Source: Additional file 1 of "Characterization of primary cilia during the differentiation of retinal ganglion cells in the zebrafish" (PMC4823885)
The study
The authors use confocal and electron microscopy to examine the presence and position of primary cilia in the embryonic zebrafish retina around the time retinal ganglion cells (RGCs) are generated, and test what cilia do there.

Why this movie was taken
It is part of the live description of cilia in single cells. Blastomeres from double transgenic embryos were transplanted into unlabelled wild-type hosts, giving scattered labelled cells; no knockdown is involved. Magenta is atoh7:gap-RFP, a membrane marker expressed in RGC progenitors and neuroblasts; green is Arl13b-GFP, which marks the ciliary axoneme. Single panel, apical at top, basal at bottom. The asterisk marks the body of the followed cell; the arrowhead (pc) marks a primary cilium. Each frame is a maximum intensity projection of a confocal stack (1 µm steps). Imaging began around 30 hours post-fertilization; the printed clock (hrs:min) runs from 00:00 to 08:30, apparently 10 min per frame. No scale bar is visible in the frames seen.

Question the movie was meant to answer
Where is the primary cilium of this cell, and how do its presence and position relate to the cell's shape and behaviour over time?

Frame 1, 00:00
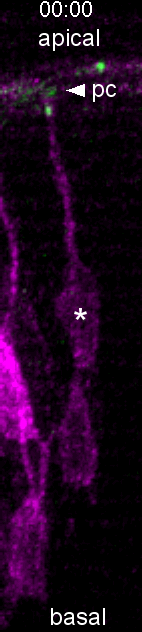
The retinal neuroepithelium makes its first neurons, the retinal ganglion cells (RGCs), from progenitors that span the tissue from the apical (ventricular) surface to the basal lamina. Nuclei move along this axis and divide apically. A newborn RGC moves its soma basally while keeping an apical process, then withdraws that process and grows an axon from the basal side. The primary cilium is built on the mother centriole, normally at the apical tip, and is dismantled before mitosis. It is therefore a marker of where the centrosome sits and of whether the cell is between divisions. The experiment asks whether the cilium stays with the apical tip as this cell changes shape.

The followed cell has switched on atoh7, so it is an RGC progenitor or neuroblast. It is elongated and apparently not in mitosis: its spindle-shaped soma lies well below the apical surface, and a slender process still reaches up to it. Arl13b-GFP is concentrated at that process's end, in a compact bright spot just below the surface and a fainter patch at the arrowhead's level, consistent with an apical cilium. Which signal is the axoneme is uncertain, since neighbours may contribute in projection. A second soma lies directly basal to it, either a separate cell or an overlapping one.

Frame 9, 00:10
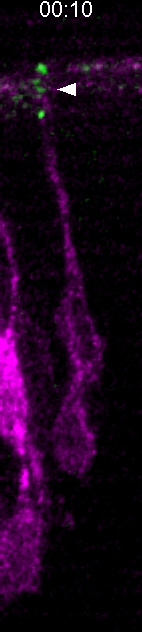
The followed cell stays attached at the apical surface, and its cilium apparently stays there too, while its soma shifts slightly basally. The widest part of the soma now sits lower, and the taper into the apical process is longer. Nuclear movement probably drives this, though ten minutes is too short to tell directed translocation from ordinary nuclear jostling.

Arl13b-GFP is still present at the arrowhead's level and in the compact spot just below it, so the ciliary signal has not followed the soma. A second bright punctum now lies at the surface directly above the process, while the one farther along the surface has gone. A neighbour's cilium moving or entering the imaged volume could explain both changes.

A membrane strand now runs through the followed soma into the more basal one. This favours two overlapping cells, the lower one perhaps sending its own apical process along the same path, so the puncta cannot yet be assigned with certainty.

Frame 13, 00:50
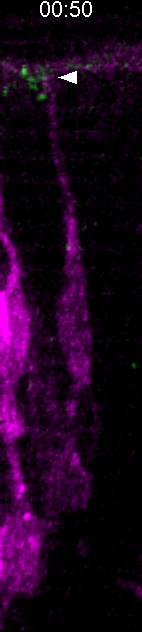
The upper soma stays at roughly the same depth while the lower one moves basally, so the two pull apart. The lower soma's base descends mainly between 00:20 and 00:40, then holds, and the stretch between the two bodies thins to a narrow neck. That neck is probably the lower cell's apical process running alongside the upper soma, which strengthens the two-cell reading. A single cell with a deep constriction is not excluded. The upper soma narrows and lengthens without a sustained descent, so the basal shift noted at 00:10 was probably nuclear jostling.

The shared-looking apical process remains slim and attached throughout. Arl13b-GFP persists at its tip at the arrowhead, weaker by 00:50, among brighter puncta that rearrange beside it and are probably neighbours' cilia. No ciliary signal clearly accompanies the descending soma. If this cilium belongs to that cell, cilium and centrosome are staying apical while the nucleus moves basally, as in other RGC neuroblasts; neither cell rounds up for mitosis.

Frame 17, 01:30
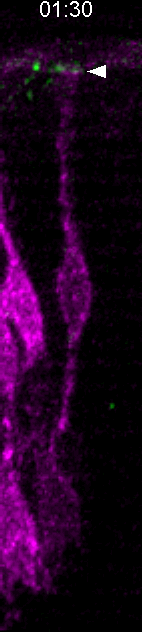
The upper cell draws its soma apically while staying stretched along the apicobasal axis. Its basal edge retreats most between 01:00 and 01:20, and the body shortens into a compact spindle. The neighbouring soma does not rise with it, so this is not whole-tissue drift. The nucleus is probably moving within a cell anchored at both ends. That could be slow, passive interkinetic movement or the start of a premitotic ascent, but the cell has not rounded.

As the soma rises, a thin process lengthens behind it toward the lower soma. This process is continuous with the upper soma's base, so the neck I assigned to the lower cell at 00:50 is more likely the upper cell's own basal process. The lower soma settles slightly farther basally.

Arl13b-GFP remains at the apical tip, gathering there by 01:20 and lying along the surface at 01:30. If it belongs to this cell, its cilium has stayed put while its soma moved, and disassembly for mitosis has not begun.

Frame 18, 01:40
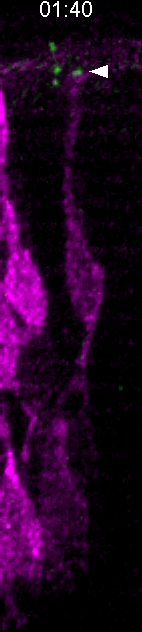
The followed cell pauses its apical ascent and stays bipolar, still between divisions. Its soma keeps almost the same depth below the apical surface and bulges to one side instead of rounding up. This argues against a rapid premitotic run and fits slow, passive nuclear movement, in which a crowded nucleus is pushed about by its neighbours.

The brighter neighbouring soma and the more basal bodies all sit farther apically, and the followed cell leans sideways. Much of this is probably shared tissue shift, so the shorter gap to the lower soma is not evidence that the lower cell is migrating. The basal process now appears to fork just above that lower soma. It may be branching, or another cell's membrane may cross it in projection.

Arl13b-GFP now forms a compact spot at the very tip of the apical process, separate from a row of puncta beside it. This strengthens its assignment to the followed cell: the cilium remains apical, with no sign of disassembly.

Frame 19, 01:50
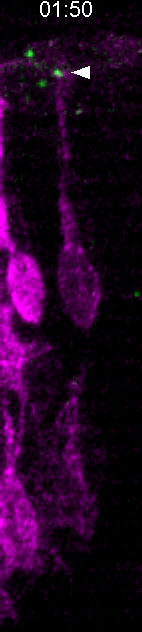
The followed cell fills out into a smooth ovoid around its nucleus and loses its visible basal connection, while its apical attachment holds. The soma stays at about the same depth, its sideways bulge is gone, and its base is now blunt, with a dark gap where the basal process ran. The process may have retracted, thinned below detection as gap-RFP membrane became sparse, or left the imaged volume. The brighter neighbour also shows a cleaner, rounded base, so a shared shift in the tissue is a real possibility and one frame cannot establish detachment.

The lower cell now ends apically in its own tapered, looped membrane. This supports two separate cells and suggests that the fork at 01:40 was at least partly that cell's membrane.

Arl13b-GFP is brighter and sits squarely on the tip of the straightened apical process, so the cilium most likely belongs to this cell. The cell is plumper but still far from the apical surface and ciliated, which argues against mitotic rounding.

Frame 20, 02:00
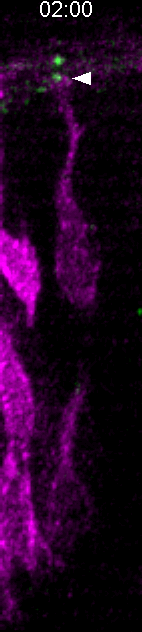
The followed cell resumes its apical ascent with its tip still anchored. Its soma sits closer to the surface and its process is shorter, with a new kink near the tip. A bent process suggests slack, probably because the soma is being pushed from below rather than reeled in by its process, though sideways displacement by a neighbour could also bend it. The brighter neighbour rises too while the lower cell stays put, so local crowding or tissue deformation may contribute. The followed soma remains elongated and unrounded.

The neighbour's base, rounded at 01:50, now tapers into a clear basal process. Such processes can therefore be missed in a single projection, which weakens the case that the followed cell has detached basally, although its own basal process is still not visible.

Arl13b-GFP persists at the apical tip, dimmer at the arrowhead, with a brighter punctum just above it. That second punctum may be a neighbour's cilium, so the dimming alone is not evidence of disassembly.

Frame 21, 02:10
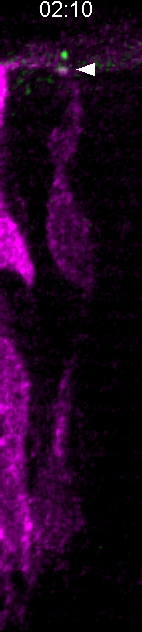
The followed cell changes shape more than position. Its soma edges apically, but its apical tip and the lower cell's tip shift the same way, so only part of the rise is the cell's own movement. The apical process, kinked at 02:00, now carries a swelling separated from the soma by a narrow waist. Cytoplasm is probably being pushed into a shortening process squeezed by unlabelled neighbours, although a folded process or overlapping membrane could look similar in projection. The base, blunt at 01:50, now draws out into an oblique point, perhaps the root of a faint basal process, which further weakens the case for detachment.

The brighter neighbour's base rises farther than the followed soma, so these nuclei are not moving as one block.

Arl13b-GFP at the arrowhead now overlaps gap-RFP membrane, which modestly supports a cilium on a labelled cell, though the process fades just short of it. The brighter punctum above remains unassigned. Without rounding or clear loss of the ciliary signal, nothing yet indicates mitosis.

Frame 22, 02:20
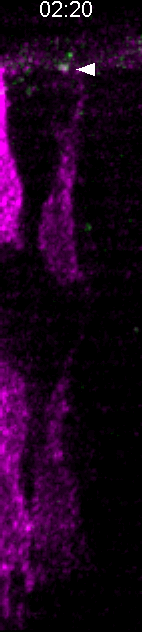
The followed cell streamlines its body instead of climbing farther. Its soma stays at nearly the same depth but narrows and slips sideways, while the swelling and waist seen at 02:10 merge into one smooth taper toward the apical surface. The waist was therefore a transient deformation, not a lasting constriction. The brighter neighbour's base withdraws apically much farther, and the followed soma shifts toward the space it leaves. This fits passive nuclear displacement in a crowded epithelium, though unlabelled cells pressing from the other side could do the same.

The lower cell's faint apical process now points toward the followed soma's oblique base, but a dark gap remains, so a basal process is still unproven.

Arl13b-GFP persists at the arrowhead, still overlapping membrane signal, while the unassigned punctum above dims. An isolated faint speck beside the soma lies outside its membrane and is not evidence that the cilium has moved. The cell remains elongated and probably apically ciliated, without mitotic rounding.

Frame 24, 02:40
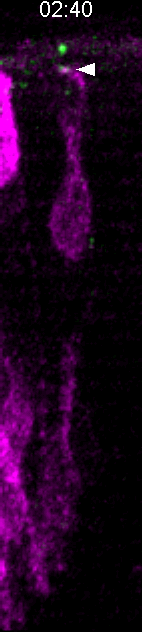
The followed cell resumes its slow apical ascent and draws its cell body into a teardrop, still anchored by a slender apical process. Its base rises in both ten-minute steps, first pointed and then rounded off, while its widest part moves up and then partly back down. The nucleus is therefore probably jostling inside a shortening body, not making a steady premitotic run. The brighter neighbour's base also rises, mostly early, so crowding may contribute. The lower cell stays put, and its apical process becomes longer and thinner. No basal process of the followed cell crosses the dark gap.

The apical process now hooks over at the surface, and its membrane runs almost into the Arl13b-GFP spot at the arrowhead. This closes the gap noted at 02:10 and strengthens the cilium's assignment to this cell. That spot peaks at 02:30 and then dims without disappearing. The separate punctum just above brightens and stays; it may be a neighbour's cilium or a distal part of this one. Mitotic rounding is absent.

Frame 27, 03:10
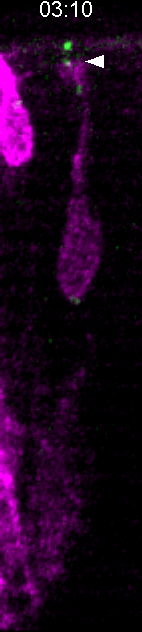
The followed cell reverses course: its soma moves basally while its apical end stays anchored, and the apical process pays out into a longer, thinner thread. The base descends mostly by 03:00 and has nearly stopped by 03:10. The brighter neighbour's base rises meanwhile, so shared tissue shift cannot explain the descent. The slow ascent was therefore not a committed premitotic run. This could be the start of RGC-like basal translocation, but after so much back-and-forth it may be another passive nuclear excursion.

A faint strand runs from the lower cell's apical process almost to the followed soma at 03:00, then fades. It is probably that process's thin end, though a basal process of the followed cell is possible.

At the arrowhead, Arl13b-GFP brightens through 03:00 and dims by 03:10, still beside a broadened apical ending, so the cilium probably remains apical as the soma leaves it. The fainter speck beside the soma slides basally about half as far again as the soma's base does, from the flank to the basal margin, and meets the faint strand at 03:00. It is therefore probably not fixed to the followed cell; it may be the lower cell's or a neighbour's cilium moving along a thin process, or non-ciliary Arl13b.

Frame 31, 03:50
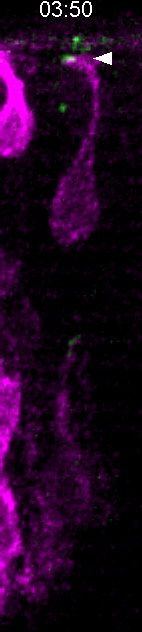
The followed cell reverses again, drawing its soma apically on a still-anchored process, steadily until 03:40 and faster in the last ten minutes. The descent at 03:10 was therefore a transient excursion, not the start of RGC translocation. The brighter neighbour's base drops at first while the followed soma already rises, so early ascent is not shared drift. By 03:50 the neighbour and deeper bodies rise too, so tissue shift may add to the last step. The soma stays teardrop-shaped, not rounded for mitosis.

Its apical process bends along the surface, and Arl13b-GFP sits on the membrane at its end, briefly streak-like at 03:30. This is the strongest evidence yet that the cilium belongs to this cell. The separate bright punctum above it stays apart throughout.

The speck near the soma's base, by contrast, keeps moving basally as the soma rises, and by 03:50 caps the lower cell's apical process as a short streak. It is probably that cell's cilium, carried on a retracting process, rather than non-ciliary Arl13b. In another cell of this study (Additional file 3), a cilium likewise moves basally past a neighbouring soma.

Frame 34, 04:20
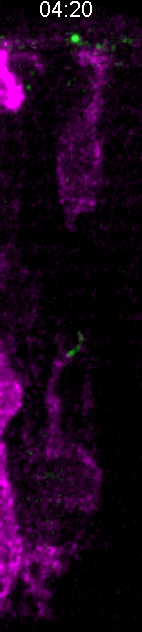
The followed cell climbs toward the apical surface as Arl13b-GFP disappears from its apical ending, the first sign consistent with ciliary disassembly before mitosis. The streak on that membrane is gone by 04:00, before the main ascent between 04:00 and 04:10, and does not clearly return; the authors' cilium arrowhead is also absent from 04:00. The cilium could instead have tilted or left the imaged volume. The bright punctum just above is a poor candidate, because it already stood there, separate, while the cell's own signal was on the membrane. The apical process shortens and thickens, probably as the nucleus and cytoplasm push into it. The brighter neighbour also rises, so crowding may contribute. The followed soma is still elongated, with a short basal tail at 04:20, so it has not entered rounded mitosis.

The lower cell keeps its soma basal and bears Arl13b-GFP beyond its apical process tip, as two streaks at 04:00 and a curved line afterward. This may be one bent axoneme or the cilia of two overlapping cells, since a second, fainter strand runs beside the process. Either supports a ciliated, non-dividing cell, probably an RGC neuroblast, whose process has detached from the apical surface.

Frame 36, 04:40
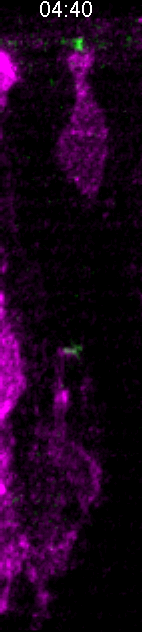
The followed cell keeps climbing apically without regaining a convincing cilium, so the loss seen at 04:20 still fits disassembly before mitosis. The bright punctum above it stretches toward the membrane at 04:30, and by 04:40 forms a short upright streak over the cell's apical ending. A separate punctum has stood there since 02:00, alongside the cell's own ciliary signal while that lasted. It keeps almost the same depth now, and the ending slides sideways beneath it. It is therefore more likely a neighbour's cilium overlapping in projection, though the cell's own is not excluded.

The soma dips slightly by 04:30, when its process thins to a stalk with a flared foot. It then ascends fast as the process shortens and thickens and its basal end narrows. The brighter neighbour rises mostly in the first ten minutes, while the followed soma dips, so shared tissue shift does not explain the ascent. The cell remains a spindle, without mitotic rounding.

The lower cell's soma stays basal. Its Arl13b-GFP resolves into a crosswise piece at the process tip and an upright piece beside it at 04:30, then lies crosswise as one band, through bending of one axoneme or overlap of two cells' cilia. A bright swelling appears along the process, perhaps membrane bunching during retraction, although the tip has not withdrawn basally.

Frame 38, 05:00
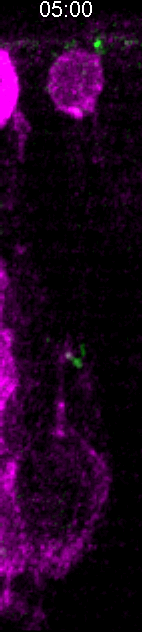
The followed cell completes a fast apical ascent and rounds up at the ventricular surface, very probably entering mitosis. By 04:50 it has absorbed its apical stalk into a barrel-shaped body; by 05:00 it is nearly spherical, with only faint membrane trailing from a bright basal cap. The neighbour's base moves basally meanwhile, so shared drift cannot explain the rise. In zebrafish retina, such a persistent G2 ascent lasts 5–30 minutes and is driven by actomyosin, unlike the stochastic jostling before it (PMC2791877). Chromosomes are unlabelled, so the mitotic stage is unknown.

The rounding strengthens the case for ciliary disassembly, since no axoneme is evident on the cell. The streak above it gives way to scattered Arl13b-GFP puncta along its apical edge at 04:50, and the bright one left at 05:00 sits at the cell's apical shoulder, having shifted opposite to the cell. It is probably a neighbour's cilium, though a ciliary remnant is possible.

The lower cell stays basal and fills out into a broad ovoid. Arl13b-GFP remains at the tip of its process, again in two pieces at 05:00, as the swelling shrinks, consistent with a non-dividing RGC neuroblast.

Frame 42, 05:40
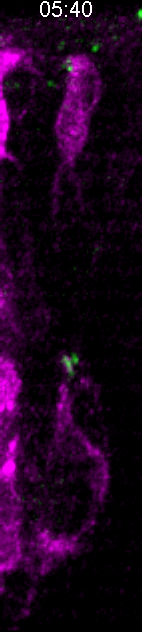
The followed cell has very probably completed mitosis, and its daughters are re-elongating at the apical surface. The cell is spherical at 05:10, then widens parallel to the surface at 05:20 with a brighter band across its middle, probably the new membrane between daughters. By 05:30 it becomes a long body with two overlapping contours, and by 05:40 two fine basal strands trail from it, suggesting one process per daughter. Overlap in projection hides a clear separation, and chromosomes are unlabelled.

No convincing axoneme sits on the rounded cell, which fits ciliary disassembly before division. The flank punctum at 05:20 is left behind as the cell reshapes, so it is probably a neighbour's. A hazy Arl13b-GFP patch at the apical end by 05:30 sharpens into a punctum at 05:40. In this tissue each daughter's centrosome returns to the apical pole once the cells separate (PMC2791877), so ciliary rebuilding there is plausible, but the authors do not mark a cilium and a neighbour's is possible.

The lower cell stays basal. Arl13b-GFP persists on the tip of its thickening process, with a second spot at 05:30 capping a fainter strand alongside, perhaps another cell's cilium. It remains ciliated while the followed cell divides.

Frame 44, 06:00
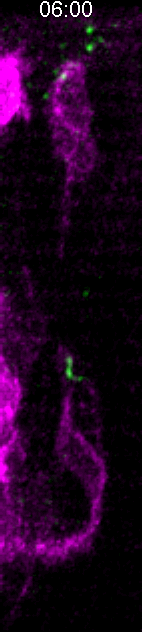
The daughters are probably settling into interphase, spreading back along the apicobasal axis while staying at the apical surface. Their shared outline broadens, and by 06:00 a rounded basal lobe bulges beside a more apical dark oval, as if two cells overlap with staggered nuclei. A thin basal strand reaches farther by 05:50 and is clearer, though no longer, by 06:00. The second strand has disappeared, so my one-process-per-daughter reading is now weaker.

Arl13b-GFP at their apical edge nearly vanishes at 05:50, then returns as a spot on the membrane. Apical ciliary regrowth remains plausible, but no axoneme is resolved.

The bright neighbour withdraws its base quickly by 05:50 and is compact at the surface by 06:00, perhaps rounding for mitosis, though it is partly out of view.

The lower cell holds its basal position. Its Arl13b-GFP forms an upright shaft alongside the slimmer process tip, with a basal hook reaching toward the fainter strand beside it; the hook may be a second cell's cilium. The signal does not fade, so disassembly is not indicated. The fine strand below its soma could be an axon or basal process, or belong to another cell.

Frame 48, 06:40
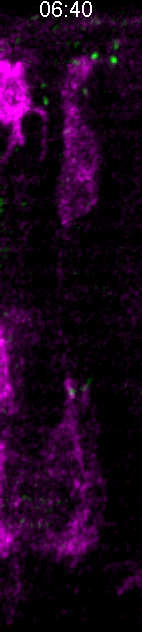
The daughters are moving their cell bodies basally after division while keeping an apical attachment. Their shared base descends gradually to 06:30 and most between 06:30 and 06:40, as the apical part narrows into a neck, so nuclei and cytoplasm are probably leaving the surface. Two basal strands at 06:30, one reaching close to the lower cell, partly revive the one-process-per-daughter reading, but only a faint strand remains at 06:40. Arl13b-GFP overlaps their apical ending through 06:30, then weakens, which fits apical ciliary regrowth, though no axoneme is resolved. The flank puncta end up in the gap beside the bright neighbour, so they are probably not the daughters'.

That neighbour shows basal processes by 06:40, one looping outward; its division remains unproven.

The lower cell's process tip and its Arl13b-GFP shift basally at a fairly even pace while its soma base stays put, consistent with process retraction. The signal separates cleanly into two streaks at 06:20, and each borders its own membrane prong by 06:40. The hook at 06:00 was therefore probably a second cell's cilium, not a folded axoneme.

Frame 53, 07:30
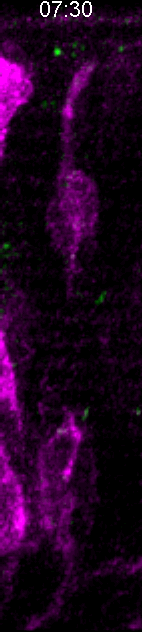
The lower cell most likely sends out its axon while withdrawing its apical process, as expected of a differentiating RGC. A thickened basal end at 06:50 gives rise to an oblique process at 07:00, which lengthens by 07:10 and then runs toward the basal edge of the view. The apical tip retracts mainly between 06:50 and 07:10, then nearly stalls. Arl13b-GFP travels with that tip, opposite the axon-like process. The signal on the membrane brightens to a spot, then dims at 07:30 while the streak alongside persists. The two may still belong to overlapping cells, so dimming does not establish disassembly.

The daughter profile keeps an apical attachment as its soma moves basally, slowly until 07:20 and then faster, drawing the apical process into a long thread. A basal process is clear by 07:00, but only one soma is resolved; its sister may be overlapped or outside the volume. The bright puncta beside its apical ending are gone or displaced by 07:30, so its cilium remains unassigned. The new streak between the cells has no labelled membrane and is probably a neighbour's.

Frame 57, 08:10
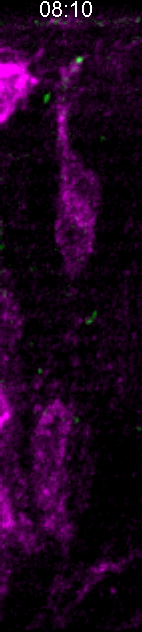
The daughter profile keeps its apical attachment, but its cilium still cannot be assigned. Between 07:30 and 08:00 a bright Arl13b-GFP punctum drifts along the surface until it overlaps the process tip, and the two still coincide at 08:10. It may be the daughter's, but its independent approach fits a neighbour's cilium, and the authors do not mark it. The soma rises and sinks again without net progress, so the basal run noted at 07:30 has paused. Its basal process is thin and intermittent, and the soma shows neither mitotic rounding nor an axon. At 07:50 a thin membrane strand curves from the soma's basal corner to the Arl13b-GFP streak between the cells, then is lost. The streak may therefore tip a labelled process of the sister or an overlapping neuroblast.

The lower cell loses its distinct apical prong: its apical end becomes a smooth dome by 08:00 without retreating farther basally, as if the remaining process is being absorbed into the soma. Only one Arl13b-GFP spot stands out from 07:40, and it dims unevenly to a faint speck beside the dome. That could be ciliary shortening, tilting or loss from the volume. Its axon-like process fades after 07:40 without a visible retracting tip, so it has probably left the volume. The persisting oblique strand may belong to another cell.

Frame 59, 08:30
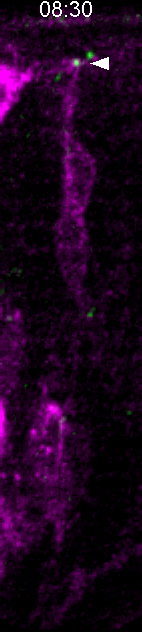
The two daughters are now probably both visible, stretched along the apicobasal axis with their nuclei stacked at different depths. The single ovoid of 08:10 shows a crossing membrane line at 08:20, then by 08:30 a waist between an apical bulge and a more basal lobe. This supports the overlapped sister suspected at 07:30, although one cell with a deformed body is not excluded. The basal end draws into a thin tail while the apical process stays attached, with neither mitotic rounding nor clear soma translocation.

A dim Arl13b-GFP spot lies on the apical tip at 08:20, where the authors' arrowhead returns for the first time since 03:50, and it is brighter by 08:30. This is the best evidence for an apical cilium after division. The bright punctum that overlapped the tip at 08:10 probably is not this cilium: a separate one lies well apical to the tip at 08:20 and beside it at 08:30. It could be the sister's or a neighbour's. The streak near the basal tail barely moved as the tail reached it, so it may be a neighbour's, though the strand at 07:50 leaves that open.

The lower cell stays basal, with Arl13b-GFP at its apical shoulder brighter again at 08:20 and faint at 08:30, arguing against complete ciliary loss.

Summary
Retinal progenitors span the epithelium, shuttle their nuclei between its surfaces and divide apically. Newborn RGCs keep their somata basal, withdraw their apical processes and grow axons basally. The cilium marks the mother centriole and is normally dismantled before mitosis.

The followed atoh7-expressing cell stayed anchored apically from 00:00 to 04:40 while its soma drifted up and down, probably by passive nuclear movement. Arl13b-GFP stayed mostly near its apical tip until 03:50 and was gone from that membrane at 04:00. The soma then ascended, fastest from 04:30, rounded by 05:00–05:10 and very probably divided by 05:40. The daughters re-elongated and shifted basally with an apical attachment. Two stacked bodies were probably visible at 08:30, with Arl13b-GFP at the apical tip.

The lower cell kept its soma basal. An Arl13b-GFP speck moved basally past the followed soma from about 02:40 and reached its process tip by 03:50. Two streaks there from 04:00 suggest a second, overlapping cell. The tip withdrew mainly from 06:00 to 07:10, and an axon-like basal process appeared around 07:00, as expected of a differentiating RGC.

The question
The movie answers this partly. The followed cell's cilium most probably sits at the tip of its apical process, regardless of soma depth: Arl13b-GFP is there at 01:50, beside the broadened ending at 03:10, and on the membrane at 03:50, the strongest interphase evidence. It disappears at 04:00, about an hour before rounding, and no convincing axoneme is seen at 05:00–05:20, which fits disassembly before mitosis. The streak over the cell at 04:40 is probably a neighbour's cilium, because a separate punctum had stood there since 02:00. The authors' arrowhead is likewise absent from 04:00 to 08:10 and returns at 08:20. A spot on the tip then, brighter at 08:30, is the best evidence for an apical cilium after division; earlier membrane signal from 05:40 is suggestive only. In the lower cell, the cilium apparently travels with the retracting process. Neighbouring cilia, projection overlap and unlabelled centrioles and chromosomes leave ownership, exact timing of loss and mitotic stage unproven.

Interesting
First, the soma reversed direction repeatedly before its fast ascent at 04:30–05:00. This matches zebrafish retina, where stochastic nuclear movement gives way to a 5–30 minute actomyosin-driven ascent in G2 (PMC2791877). What is new here is that the cilium may go before that run. I am moderately sure of the order; tracking labelled nuclei, cilia and a cell-cycle reporter in single cells would test it.

Second, Arl13b-GFP reappeared at the apical end by 05:40, about half an hour after rounding, but a cilium is convincing only at 08:20–08:30. Regrowth could therefore take anywhere from half an hour to about three hours, and the sisters might re-ciliate at different times, which could bias their fates. I have low confidence; labelling centrioles, histones and membrane, then tracing both sisters' fates, would test it.

Third, the lower cell's axon-like process emerged opposite its Arl13b signal, as expected from earlier work in which the RGC centrosome stays apical while the axon emerges basally (PMC3087191). The signal dimmed unevenly after 07:40 as the apical prong was absorbed, then partly recovered at 08:20, so ciliary shortening is only a guess. I am moderately sure of the geometry; single-cell centrin imaging and ciliary disruption would test both.

